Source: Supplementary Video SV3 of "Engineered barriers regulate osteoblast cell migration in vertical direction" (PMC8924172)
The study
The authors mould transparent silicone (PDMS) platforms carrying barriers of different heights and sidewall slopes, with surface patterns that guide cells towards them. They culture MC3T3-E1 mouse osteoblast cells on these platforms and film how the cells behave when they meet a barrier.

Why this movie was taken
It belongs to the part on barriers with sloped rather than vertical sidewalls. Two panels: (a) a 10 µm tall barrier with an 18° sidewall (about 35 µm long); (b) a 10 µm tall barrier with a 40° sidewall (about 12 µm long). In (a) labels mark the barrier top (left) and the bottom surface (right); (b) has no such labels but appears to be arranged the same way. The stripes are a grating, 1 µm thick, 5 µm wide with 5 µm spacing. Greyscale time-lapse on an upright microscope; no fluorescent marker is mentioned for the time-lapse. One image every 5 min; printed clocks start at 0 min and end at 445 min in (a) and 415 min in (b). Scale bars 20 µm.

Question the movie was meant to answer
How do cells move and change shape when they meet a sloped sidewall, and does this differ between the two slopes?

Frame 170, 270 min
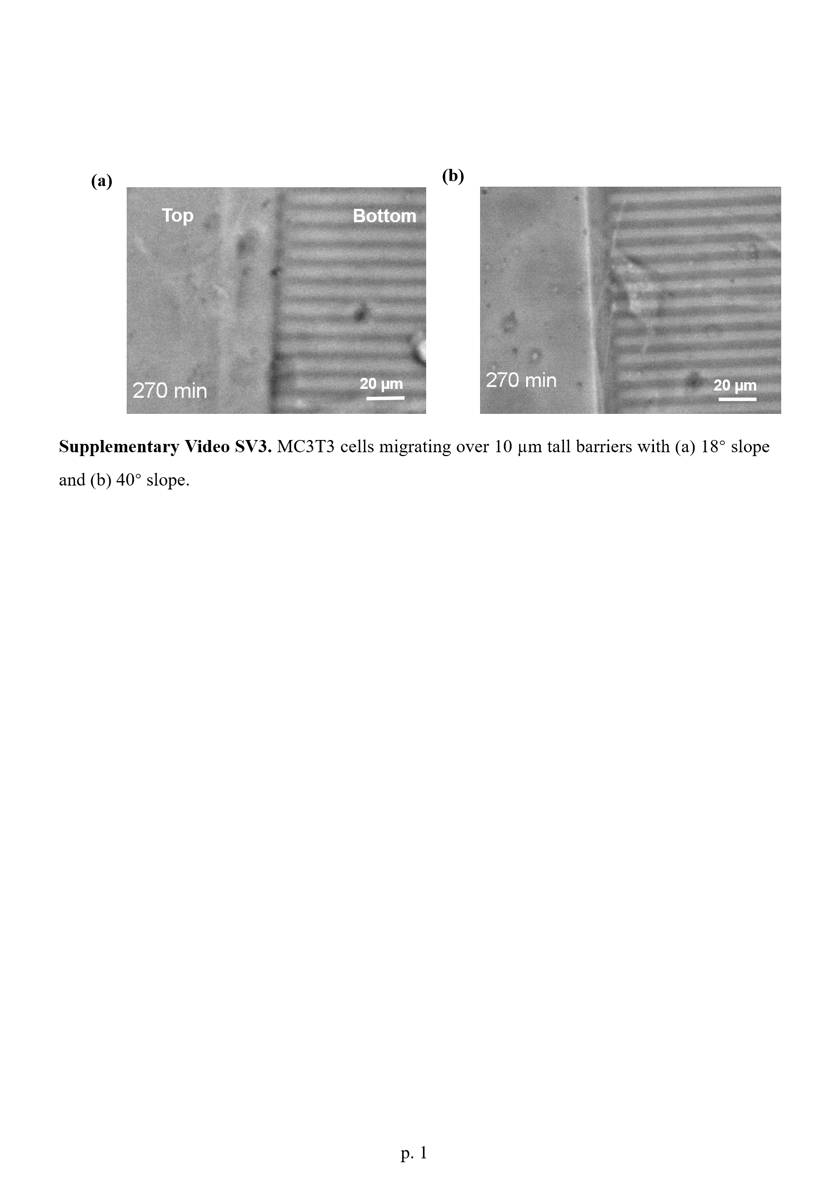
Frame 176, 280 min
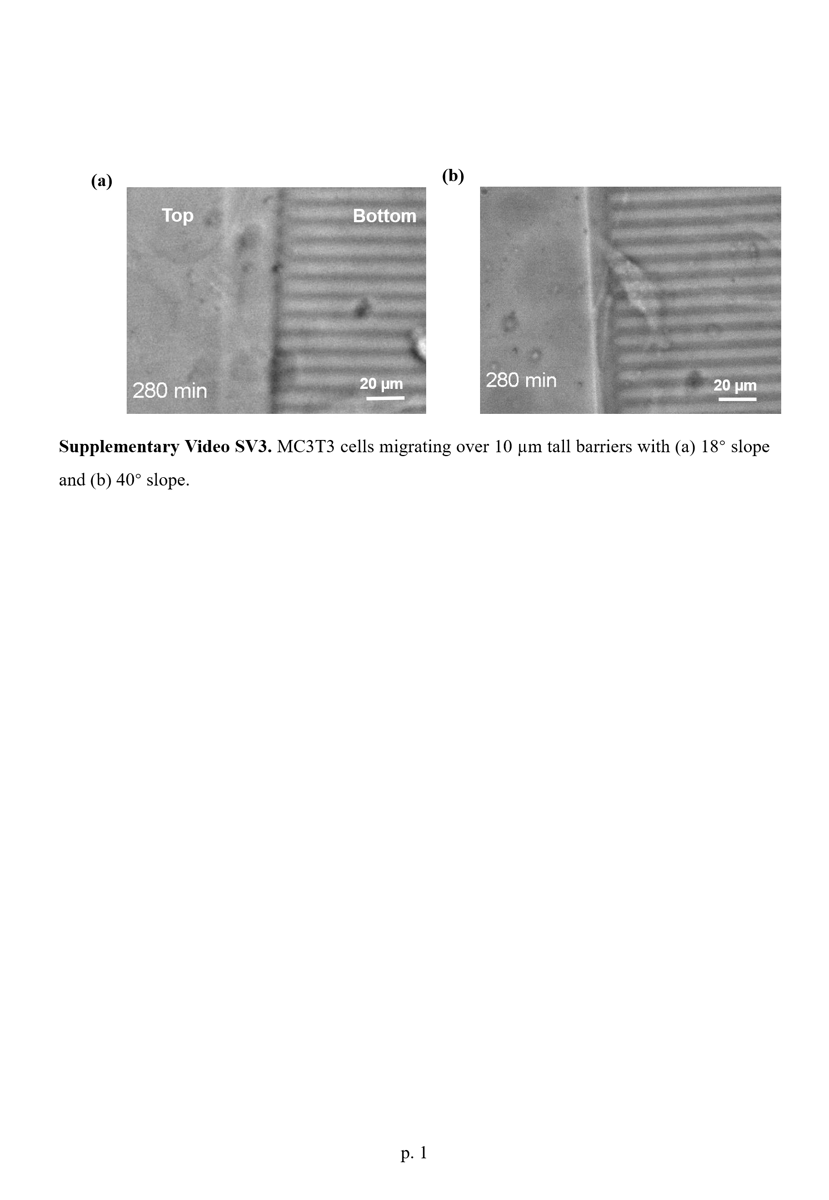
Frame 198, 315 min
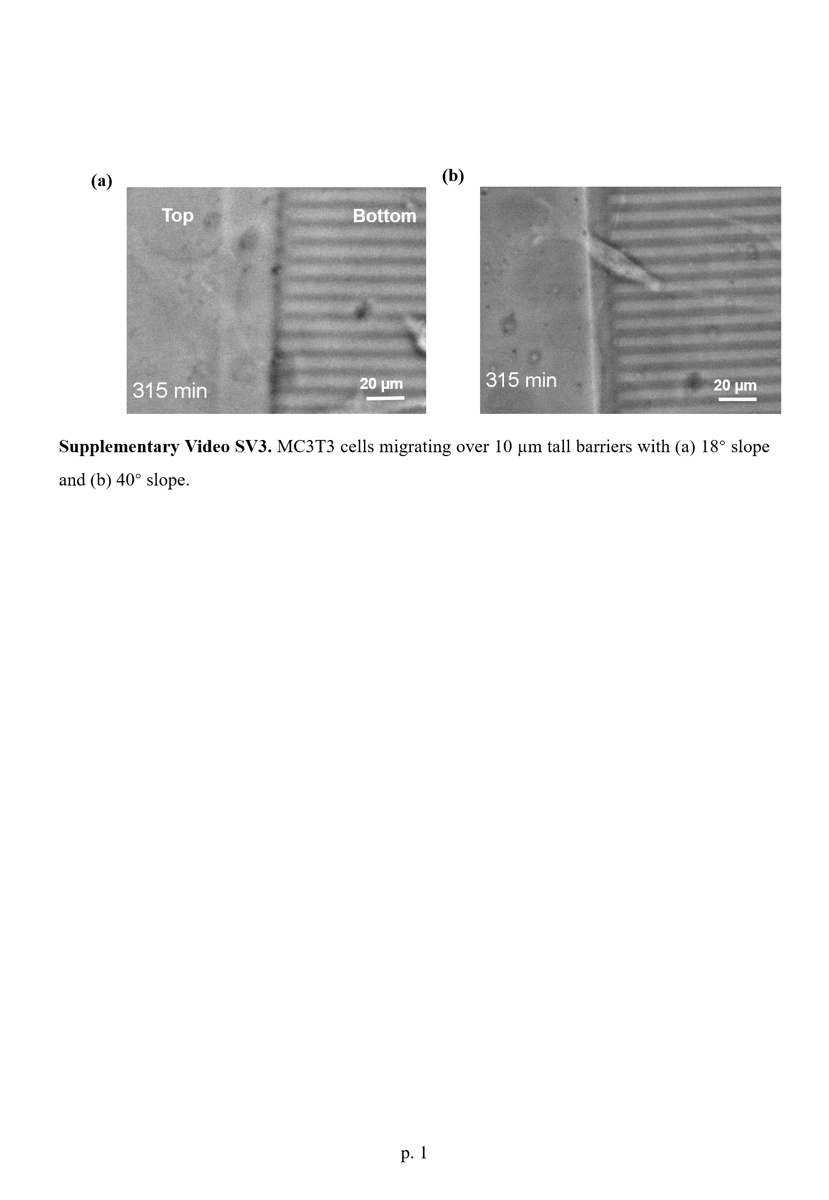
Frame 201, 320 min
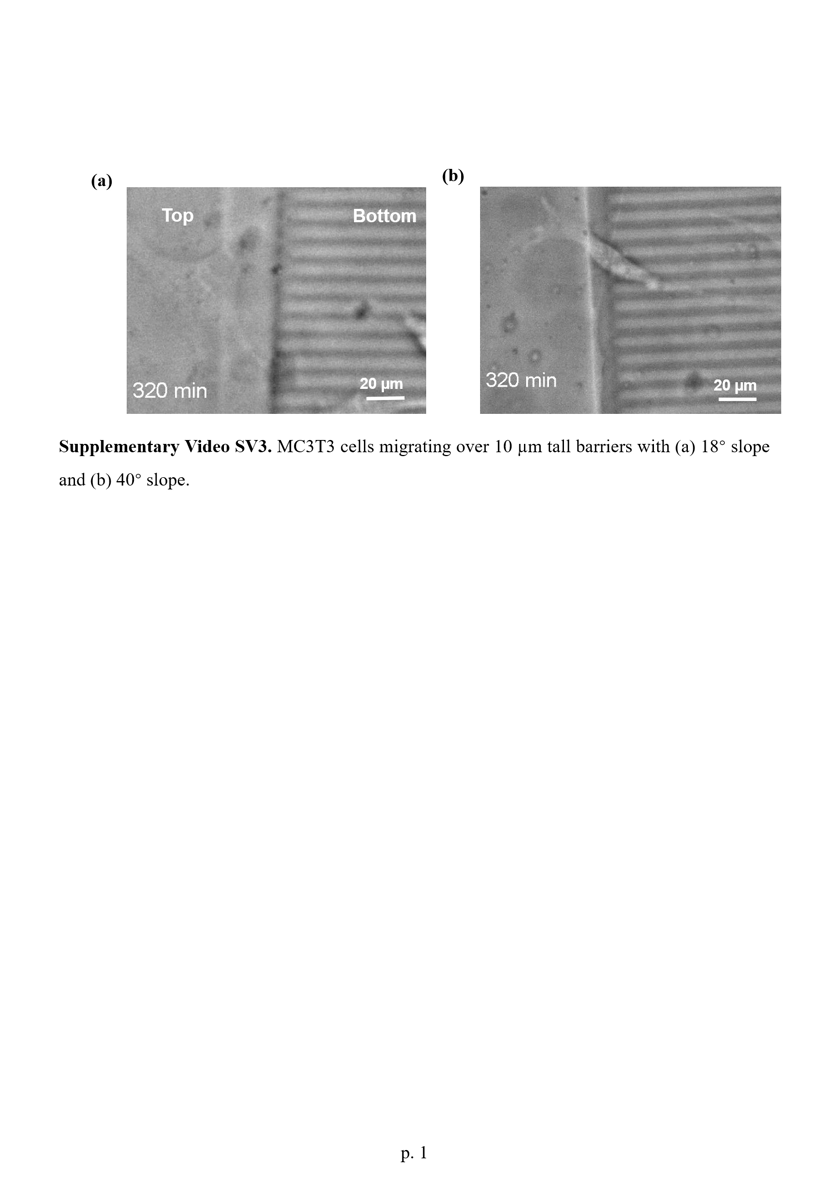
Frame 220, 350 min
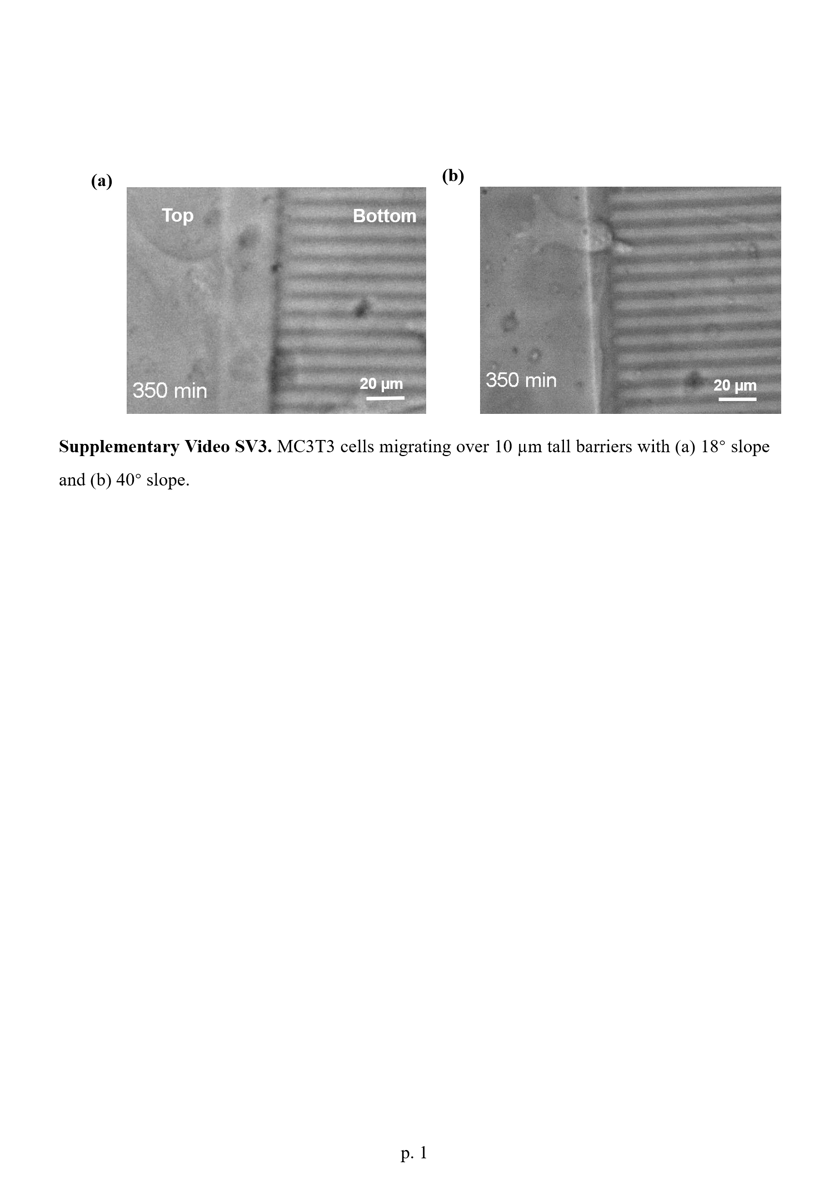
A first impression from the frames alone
The tail lengthens away from the direction of travel, along a strand to a neighbour, before collapsing. Seen: from 320 to 345 min the bulk moves toward the rim, yet the tail end extends obliquely across the ridges from about 25 to nearly 60 µm past the foot. It follows the line of a fine strand present from about 300 min that appears to meet a process of the lower daughter. The tail is nearly gone at 350 min. A passively stretched tail keeps its far end fixed, so the outward advance of this end needs another force or active extension. Inference: candidates are pulling through a cell-cell tether, protrusion guided along a tether or retraction fibre, or a second competing front. The strand is near the detection limit, so contact is not proven.

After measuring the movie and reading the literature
Climbing cell's tail draws out, then snaps back
In one filmed bone-forming cell climbing a slope, the thick part of the tail advanced backwards for about 25 minutes along a thin thread leading towards a neighbouring cell's process, and then sprang back within 5 minutes.

The cause of this behaviour cannot be tested in these movies: there is no force, adhesion or membrane label, and the neighbour's body is outside the image. What can be tested is whether the tail really grows backwards. In this one cell it does. Each image is repeated three or four times, so the event is six distinct images. Over them the end of the thick tail goes from about 24 to 56 µm past the foot in 25 min, with drift near one pixel, and the advance is visible in raw frames. It depends on the threshold: at 20 it stalls once and falls back at 345 min, and the brightest part, above 25, does not advance. By 350 min the tail has sprung back 45 µm.

The strand is clear once the grating is subtracted, exceeds a shifted control path, and is absent before either cell arrives. At 205-250 min the climber extends a side process toward the lower daughter's process, and by about 250-265 min a line joins the two regions. Whether the membranes touch cannot be told.

My preferred explanation, at 45%, is that a rear hold failed. The bulky rear rests until 320 min, shifts sideways and outward in one interval, and then lies along a straighter line, while area stays nearly flat and the far strand hardly moves. The advancing end would then be a boundary between thick and thin and would not by itself demand a new motor. Against this, the bulge itself moves outward, area rises about 10%, and the strand shifts by 2-4 px where I first placed its anchor. Some strand shortening, inflow, protrusion or pulling is needed. The neighbour's visible process neither thickens nor shifts, which speaks against pulling, but the strand relaxes by about 4 px near x = 225-235 after the snap, so it carried some tension. The reader's statement that the bulk moves to the rim is by eye only; the contrast centroid moves outward.

Among four climbers whose rear stays in view, outward rear growth is seen in two. The other, in SV1a, has no visible strand and uses a forked protrusion before collapsing, which partly meets the reader's refuting condition. Strand-following is one of four.

The paper does not describe this; Fig. 9c shows the posture in a fixed cell. The nearest work opened shows tension, thinning and separation after contact and recoil of threads. What remains new is a backward advance of the thick tail, in one cell.

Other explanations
1. Pull through a tether by the neighbour (about 25%). For: continuous line, straightening, snap, and about 4 px relaxation at x = 225-235 by 355 min, meaning the strand carried some tension. Against: the neighbour's visible process does not thicken (contrast at x = 275-295 goes 22.8 to 17.5 over 320-345 min), and at x = 265-285 the strand shifts less than 1 px at the snap. A faint bead at x = 260-262 is static at 335-340 min (weak). The neighbour's body is outside the image, so its movement is untested.
2. Active protrusion along strand or groove, a second front (about 25%). For: an active rear protrusion in SV1a, a small area rise, outward centroid. Against: no visible ruffle or fan in SV3b, and the tail crosses ridges obliquely.
3. Optical or threshold effect (about 5%). For: no advance at the strictest threshold, stripe residuals from focus change at 300-305 and 315-330 min. Against: visible in raw images, small drift.
4. Retraction fibre of the climber's earlier tail: disfavoured, since that tail pointed to about (165,150) and collapsed at 290-295 min while the strand ran separately at y about 96-117.

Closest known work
Nearest: PMC5988567 (opened): colliding neural crest cells lose cell-matrix adhesions near the contact, tension builds across it, the contact thins and the cells separate. Same: contact region, thinning, abrupt separation; loss of a local hold is only inferred here. Differs: no outward advance of a thick tail along a thread in the passages read.
PMC9030013 (opened): threads form after contact as cells move apart, thin, break and retract like an overstretched elastic band; thick ones have tapering bases. Same: thread and recoil. Differs: mesothelioma cells on nanofibres.
PMC4361054 (opened): fibroblasts on fibres contract and expand along them; no neighbour strand.
PMC8924172 (source, opened). Abstract only: PMC4398973, PMC10881163 (abrupt tail retractions in fibroblasts).
Left as new: in one cell, backward advance of the thick tail along a thread before recoil.

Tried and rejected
Pure passive stretch with every point fixed or moving inward: does not fit the moving bulge, but is not excluded for the thin process beyond it. Whole-strand reeling by the neighbour: no thickening or translation seen in the visible part, not excluded. An anchor exactly at x = 215-225: dropped, since the strand moves 2-4 px there. Tail-end threshold 25: no advance. Area mask at 345 min in a check failed. SV1a automatic tip trace too noisy. Contrast centroid moves outward, but misses the low-contrast front on the barrier top. Searches for rear regrowth along retraction fibres gave no direct match.

